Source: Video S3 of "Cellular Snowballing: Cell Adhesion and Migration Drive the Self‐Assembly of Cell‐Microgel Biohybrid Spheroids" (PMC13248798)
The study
The authors culture adherent mammalian cells with gelatin methacryloyl (GelMA) hydrogel microparticles (microgels), which carry cell-adhesive RGD motifs, and test how microgel size, cell number and the shape of the culture vessel affect what cells and microgels do together.

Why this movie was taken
It is the large-microgel member of a set of three (small, medium, large) filmed in a geometrically unconstrained environment, a flat, untreated Petri dish. NIH/3T3 mouse fibroblasts (about 15 µm across in suspension; 3 million per 60 mm dish in 5 mL) are mixed with large microgels (about 152 µm across). Total microgel surface area is kept similar between sizes. Single panel, greyscale transmitted-light microscopy with a 10x objective; no fluorescent marker. The printed clock runs from 00h00m to 71h45m. Images were acquired every 5 min; the movie appears to show about one distinct image per 15 min. Scale bar 200 µm.

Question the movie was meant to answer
How do the positions and arrangement of fibroblasts and large microgels change, if at all, over about three days on a flat surface?

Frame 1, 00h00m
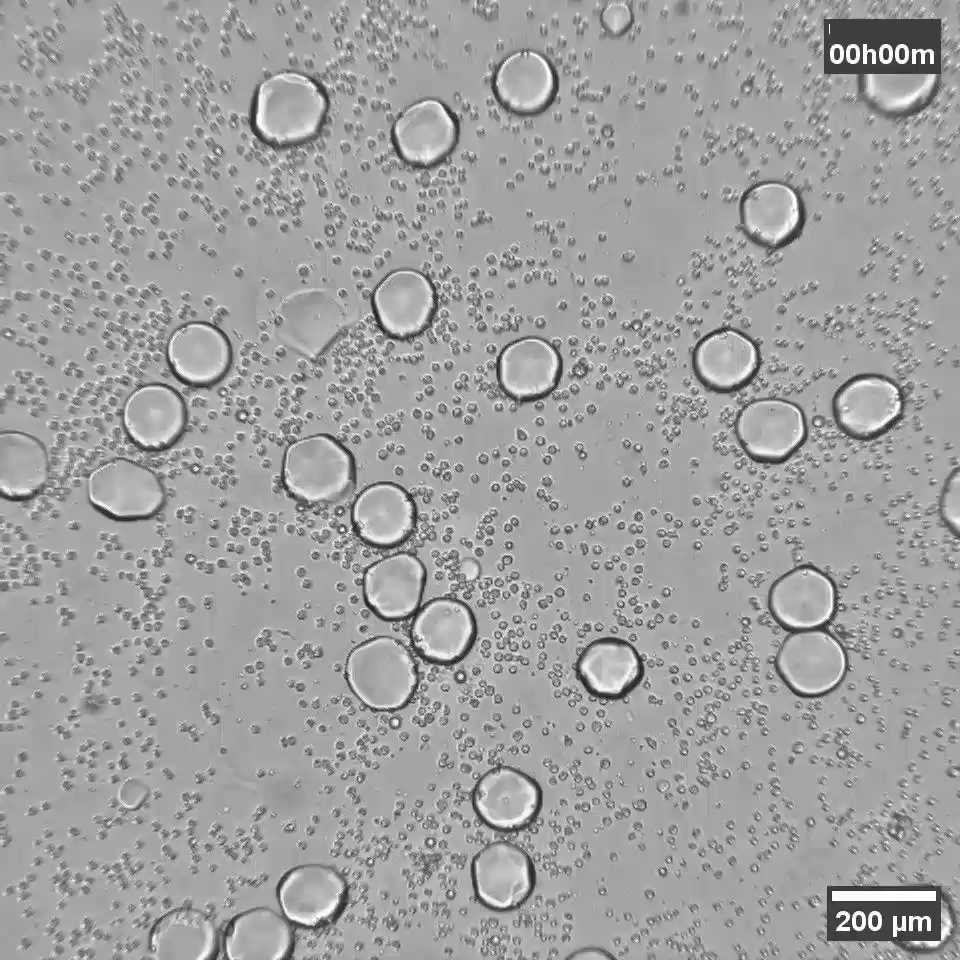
NIH/3T3 fibroblasts have just settled among GelMA microgels and have not yet built anything with them. Fibroblasts normally use integrins to grip ligands such as the RGD motifs in GelMA, then link those adhesions to actin, spread, crawl and pull with actomyosin. Untreated plastic usually offers them a weaker foothold, so the microgels and neighbouring cells are probably their best anchorage. Cells that bridge two microgels, or a microgel and a cell cluster, could draw them together. The experiment asks whether such forces can rearrange particles about ten times a cell's diameter, with no walls to confine them. Each large microgel has far more volume and weight than a cell, and relatively few are present, so gaps of several hundred micrometres may be hard to bridge.

For now the fibroblasts are round and lie singly or in small, loose groups, with no clear spreading or protrusions, as expected of freshly suspended cells. Some sit beside microgels, but none visibly coats or bridges them. The microgels are scattered with smooth, bare outlines; the few pairs and short chains that touch probably reflect chance settling, since no cell layer joins them. One pale, angular piece is probably a damaged microgel.

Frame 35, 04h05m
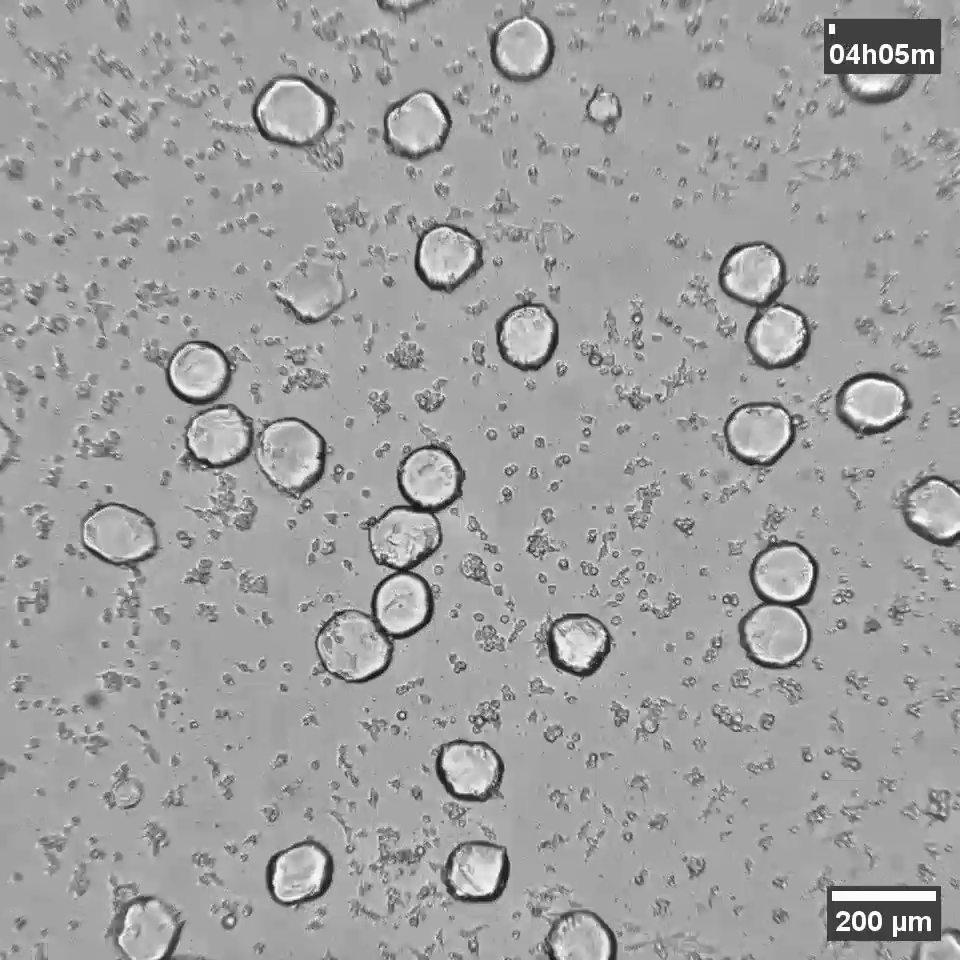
The fibroblasts are becoming adhesive and motile, and the microgels are starting to move. Evenly scattered round cells gather into small clumps over the first two hours or so. Many become angular or elongated, so they gain some hold on the untreated dish, but the clumping suggests that cell-cell adhesion, probably through cadherins, competes well with that weak substrate. Cells also settle on the microgels: smooth surfaces become textured and rims bumpy from about two hours, consistent with integrin binding to RGD and early spreading.

The microgels barely move in the first hour, then travel up to roughly 130 µm. Two in the upper right meet, while the central chain loses one member, which ends up beside the left-hand pair; the lower pair moves further apart. Neighbours taking different directions argues against simple drift alone. Attached cells probably push, pull or roll the microgels by gripping the dish, though gentle currents may help. So far this is reshuffling, with no net gathering.

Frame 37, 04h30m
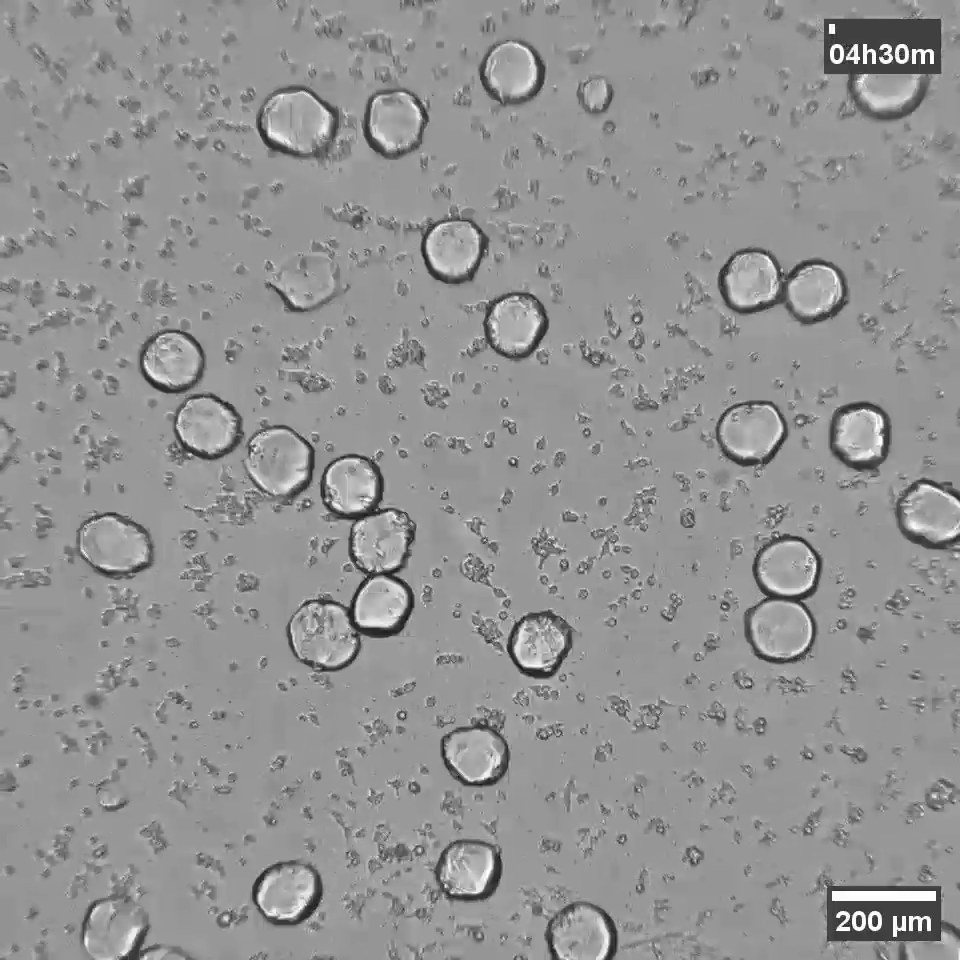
Microgels are now pivoting around one another while staying in contact, so some pairs probably have a sticky joint, perhaps made by cells held between the two RGD surfaces, though none can be resolved there. The top member of the central chain swings about 50° around its neighbour and travels roughly 150 µm, ending about one cell's width from the left-hand group. In the upper right, one partner swings around the other by a similar angle. The two microgels at the upper left also draw closer, while the lower right pair barely moves.

The fastest reach about 6 µm/min, whereas mouse fibroblasts crawling on a flat substrate average about 1 µm/min [PMC6392322]. Crawling alone is therefore an unlikely driver. Changing outlines and surface cell patterns suggest rolling, perhaps triggered by uneven cell pulling or added weight, with currents or stage motion possibly helping. Nearby cell clumps hardly shift, consistent with attachment to the dish. Chance contacts may thus be kept, but there is still no compaction.

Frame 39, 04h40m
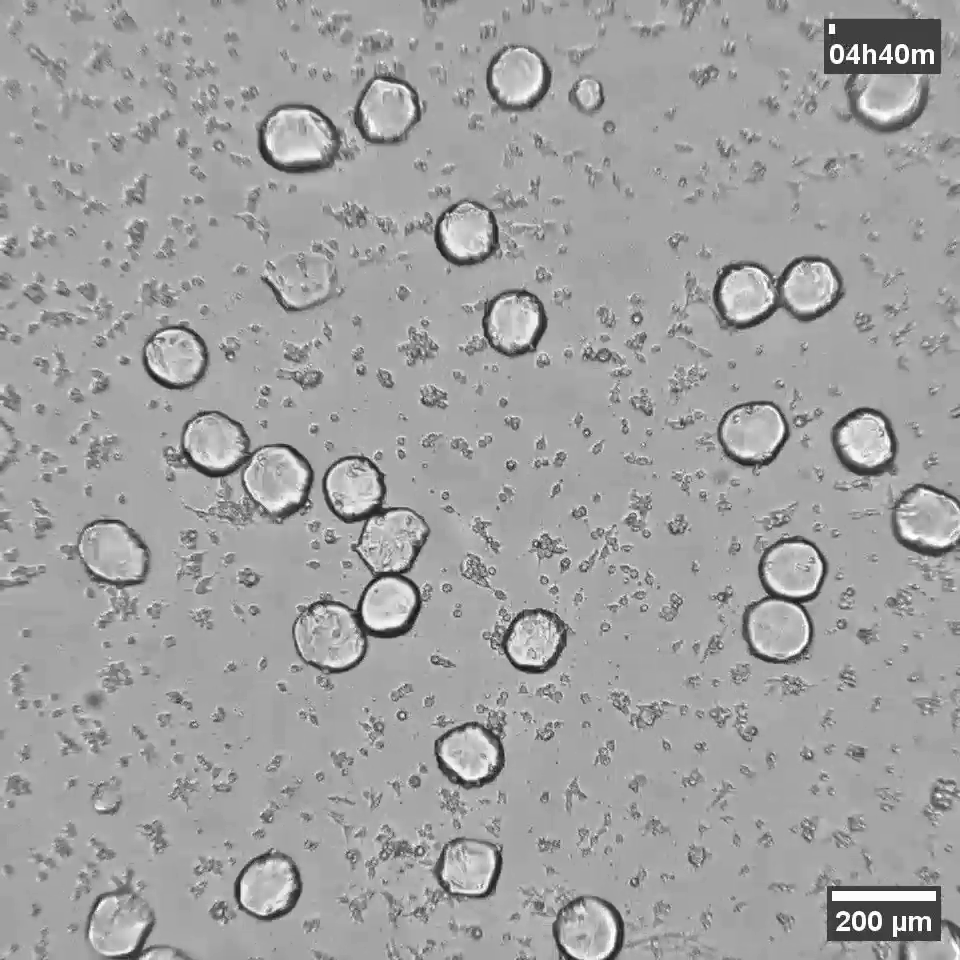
The microgels are still shuffling, and each gain in contact is offset elsewhere. In the left-hand group, two neighbours each shift about 35 µm, closing the roughly one-cell gap between them until their rims touch. The same shift opens the gap to the microgel above, which hardly moves, to roughly 60 µm. The four-member central chain stays connected, and the upper right pair pivots about 15° without separating. This fits a flexible joint, perhaps made by trapped cells, but two microgels resting against each other could look the same.

Microgels move in different directions: the upper left two shift about 30 µm in nearly opposite directions, while the single microgel below them travels about 40 µm. A uniform current or stage shift cannot explain that. Uneven pulling or weight from attached cells, tipping each sphere into a roll, remains the likelier cause. Nearby cell clumps stay almost in place, so they are probably anchored, and no cell sheet visibly bridges the microgels.

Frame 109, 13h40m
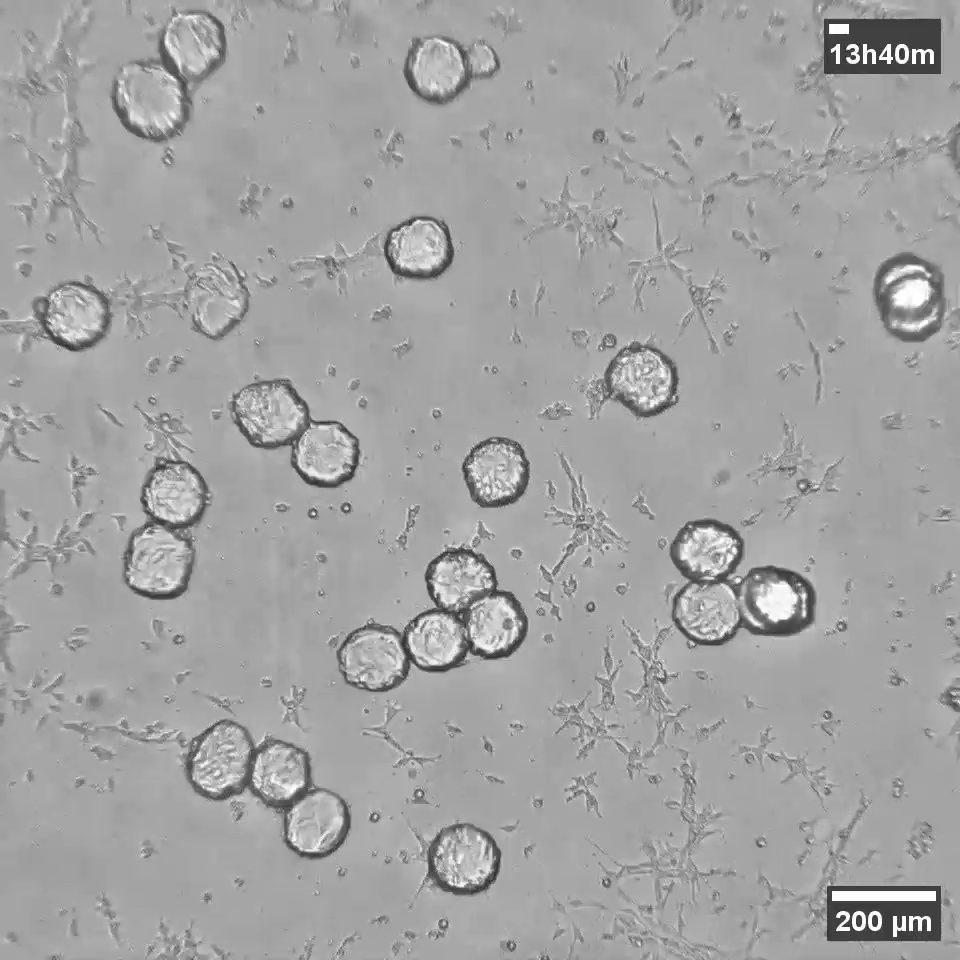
The fibroblasts now hold microgels together, so random shuffling is turning into local clustering. Cells first spread on both surfaces: on the dish, clumps become star-shaped colonies and thin strands, while elongated cells cover most microgels, consistent with integrin-RGD adhesion and actin spreading.

Clusters grow by encounter: in the lower left, two microgels join by about 10h40m and a third by the end. Contacts can still fail, since the central chain splits early and a left-hand trio loses a member. The re-formed central group of four then turns about 55° with its arrangement unchanged after 12h10m, as if mechanically linked.

In the upper right, one microgel overlaps its partner from about 7h35m and stays stacked to varying degrees; two also overlap in the right-hand cluster. Staying perched suggests cell adhesion and probably actomyosin pulling, and favours a real joint over mere resting contact. Wide gaps persist: the strands span a few, such as near the pale microgel, but have not closed them.

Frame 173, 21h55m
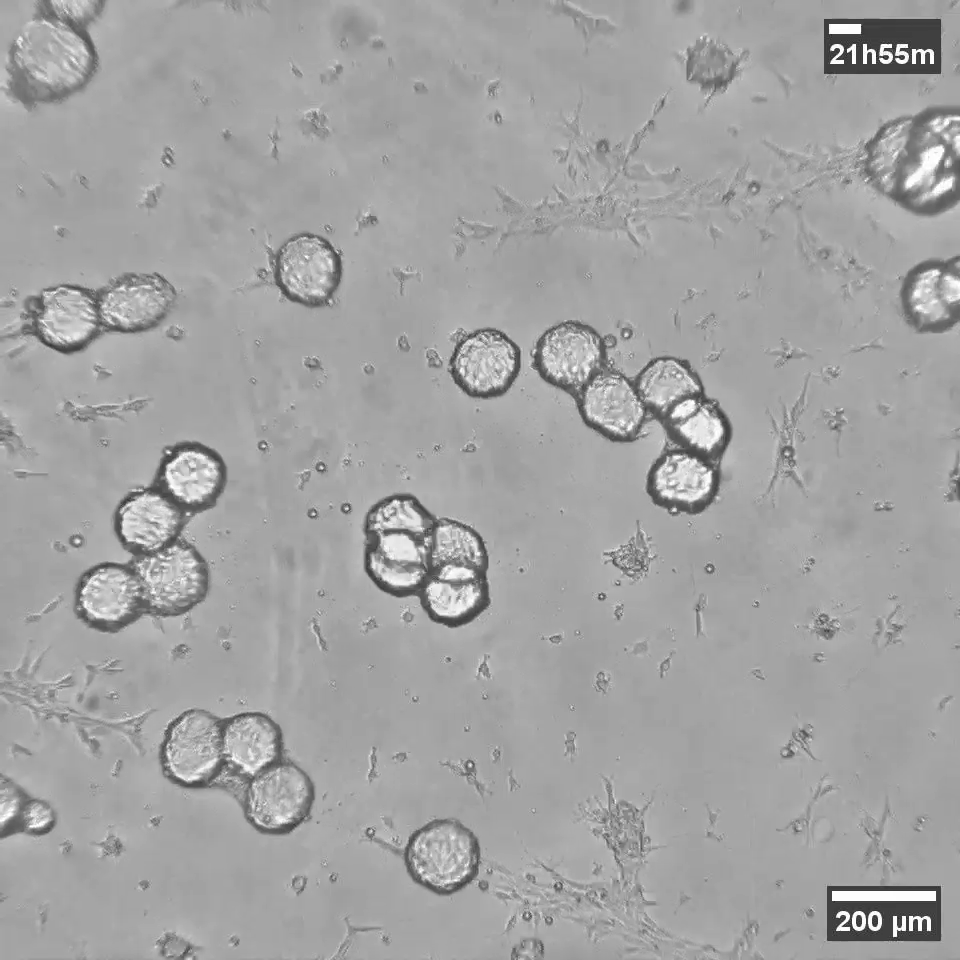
The fibroblasts are now compacting what they have joined, as well as linking new microgels. The clearest case is the pale microgel and its left neighbour: cell strands spanned a gap of roughly 140 µm, which closes steadily to contact by about 19h10m. That is around 0.4 µm/min, a pace suited to actomyosin traction rather than rolling, so strands can close wide gaps after all.

Elsewhere growth still relies on encounter. Two pairs on the left form a chain of four by 15h05m, which later swings as a unit. The right-hand stack opens into an arc of four, and a single microgel joins it around 17h50m. The central chain folds into a compact, partly stacked cluster by 20h25m, while a cell web now visibly fills the notch in the lower-left trio.

Star-shaped colonies on the dish also retract: the one near the centre shrinks into a small, dense clump after 19h10m, probably because contractility and cell-cell adhesion overcome its weak hold on plastic.

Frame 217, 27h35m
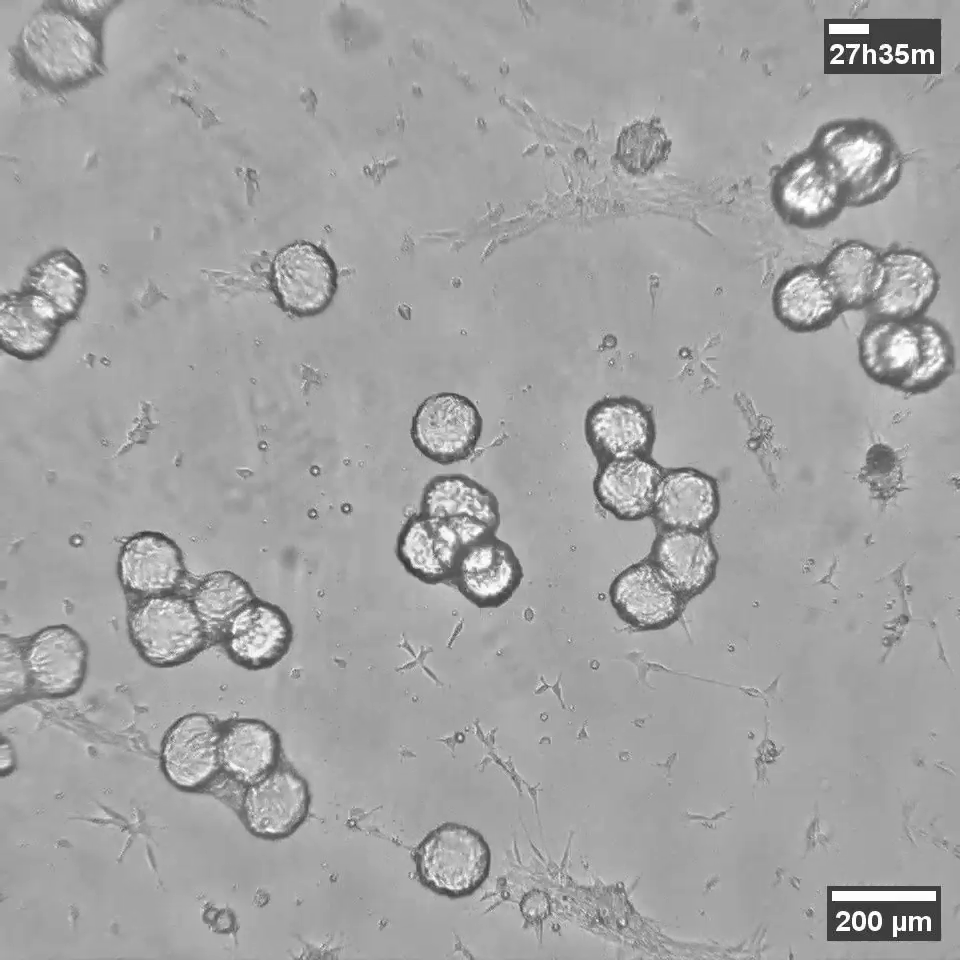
The fibroblasts now hold microgel groups together as mobile, flexible assemblies, and compaction proves reversible. The arc of five swings and straightens, its stacked member dropping back into line by about 23h45m, yet no microgel is lost. The left chain of four tumbles repeatedly before settling by about 25h35m into a tighter cluster, with cell webs in its notches. The joints therefore bend without breaking, as expected of living cell bridges.

The stack at the upper right travels roughly 150 µm toward the strand attached to it, mostly by 24h40m. At just under 1 µm/min this fits traction along a dish-anchored strand, although rolling could contribute. In the lower left, a strand now reaches the nearly stationary trio. A lone microgel approaches the central cluster, mainly after 25h35m, but no bridge is visible and a gap remains.

The spiky colony at the top rounds up and moves about 200 µm, probably as contractility and cell-cell adhesion outcompete its hold on plastic.

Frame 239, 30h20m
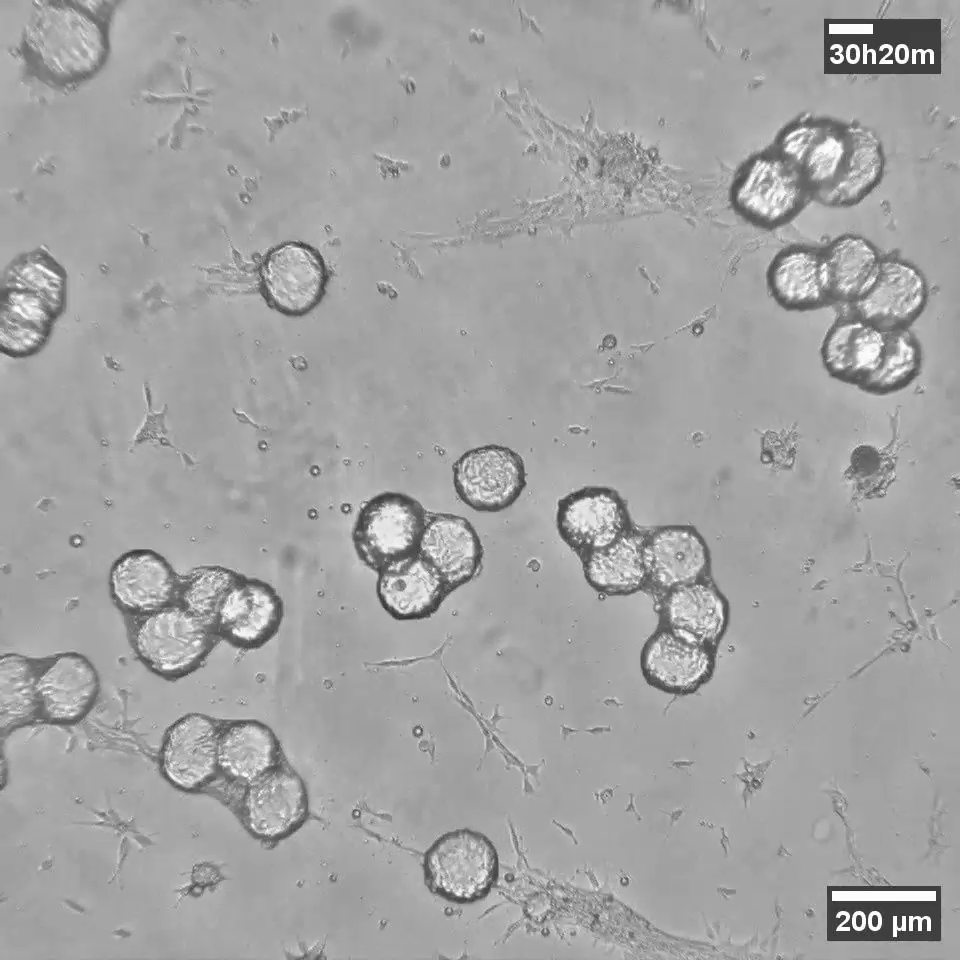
The fibroblasts are rearranging assemblies in two modes: slow traction along strands, and sudden turns of whole groups. In the lower left, the strand-linked pair moves about 45 µm closer to the stationary trio. At the upper right, the stack travels roughly 80 µm further toward its strand while opening to reveal three microgels. Both shifts are well under 1 µm/min, as expected of actomyosin pulling. The rounded colony near the top spreads again and merges with that strand, so its detachment was reversible and it may now add pulling cells.

The central cluster turns over between 29h25 and 29h35; three members show, the fourth probably hidden under the brighter one. In the next ten minutes the arc of five straightens from a hook and its upper end swings about 230 µm, far too fast for crawling. The turns follow one another instead of coinciding, and the lone microgel nearby stays put, which argues against one shared flow and fits separate tipping events. The joints survive in both groups, whereas that lone microgel overlapped the cluster at 28h50 and had separated by 29h25: brief contact is not enough.

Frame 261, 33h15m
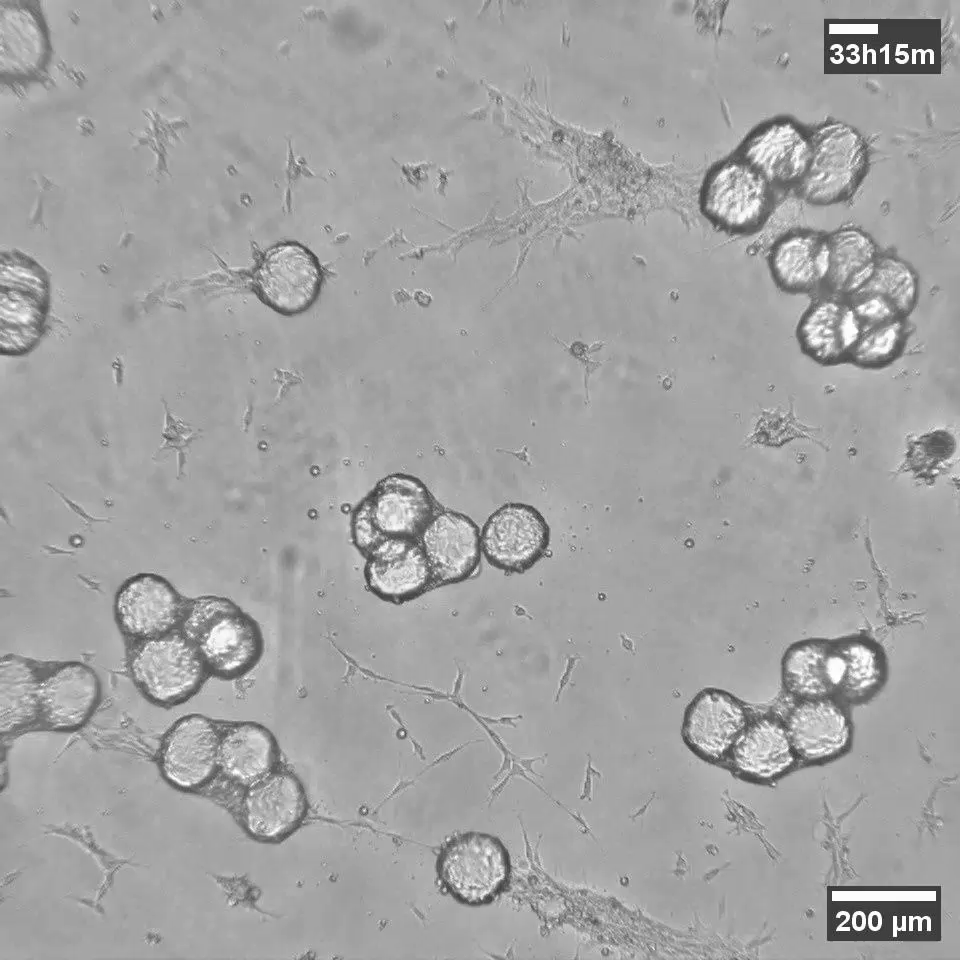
The fibroblasts are folding loose chains into denser groups. Just below the upper right stack, the hooked group of five closes as its lower pair tucks against the upper row, largely by 32h20, without losing a member. The stack itself advances about 60 µm further toward its strand, again at a traction-like pace, while cells now appear to span the space between it and this group. On the left, the cluster of four moves to within about 25 µm of the trio.

The other arc of five instead creeps, then swings about 50° after 32h40. Its far end moves at roughly 8 µm/min, again suggesting rolling or tipping, yet its joints and the cell web in its notch survive.

The central cluster shows its fourth member again, confirming it was hidden. The lone microgel now touches this cluster, with no clear bridge yet. Near the bottom, a strand links the trio to a single microgel that shifts slightly away, toward the dish colony on its other side, perhaps a tug-of-war.

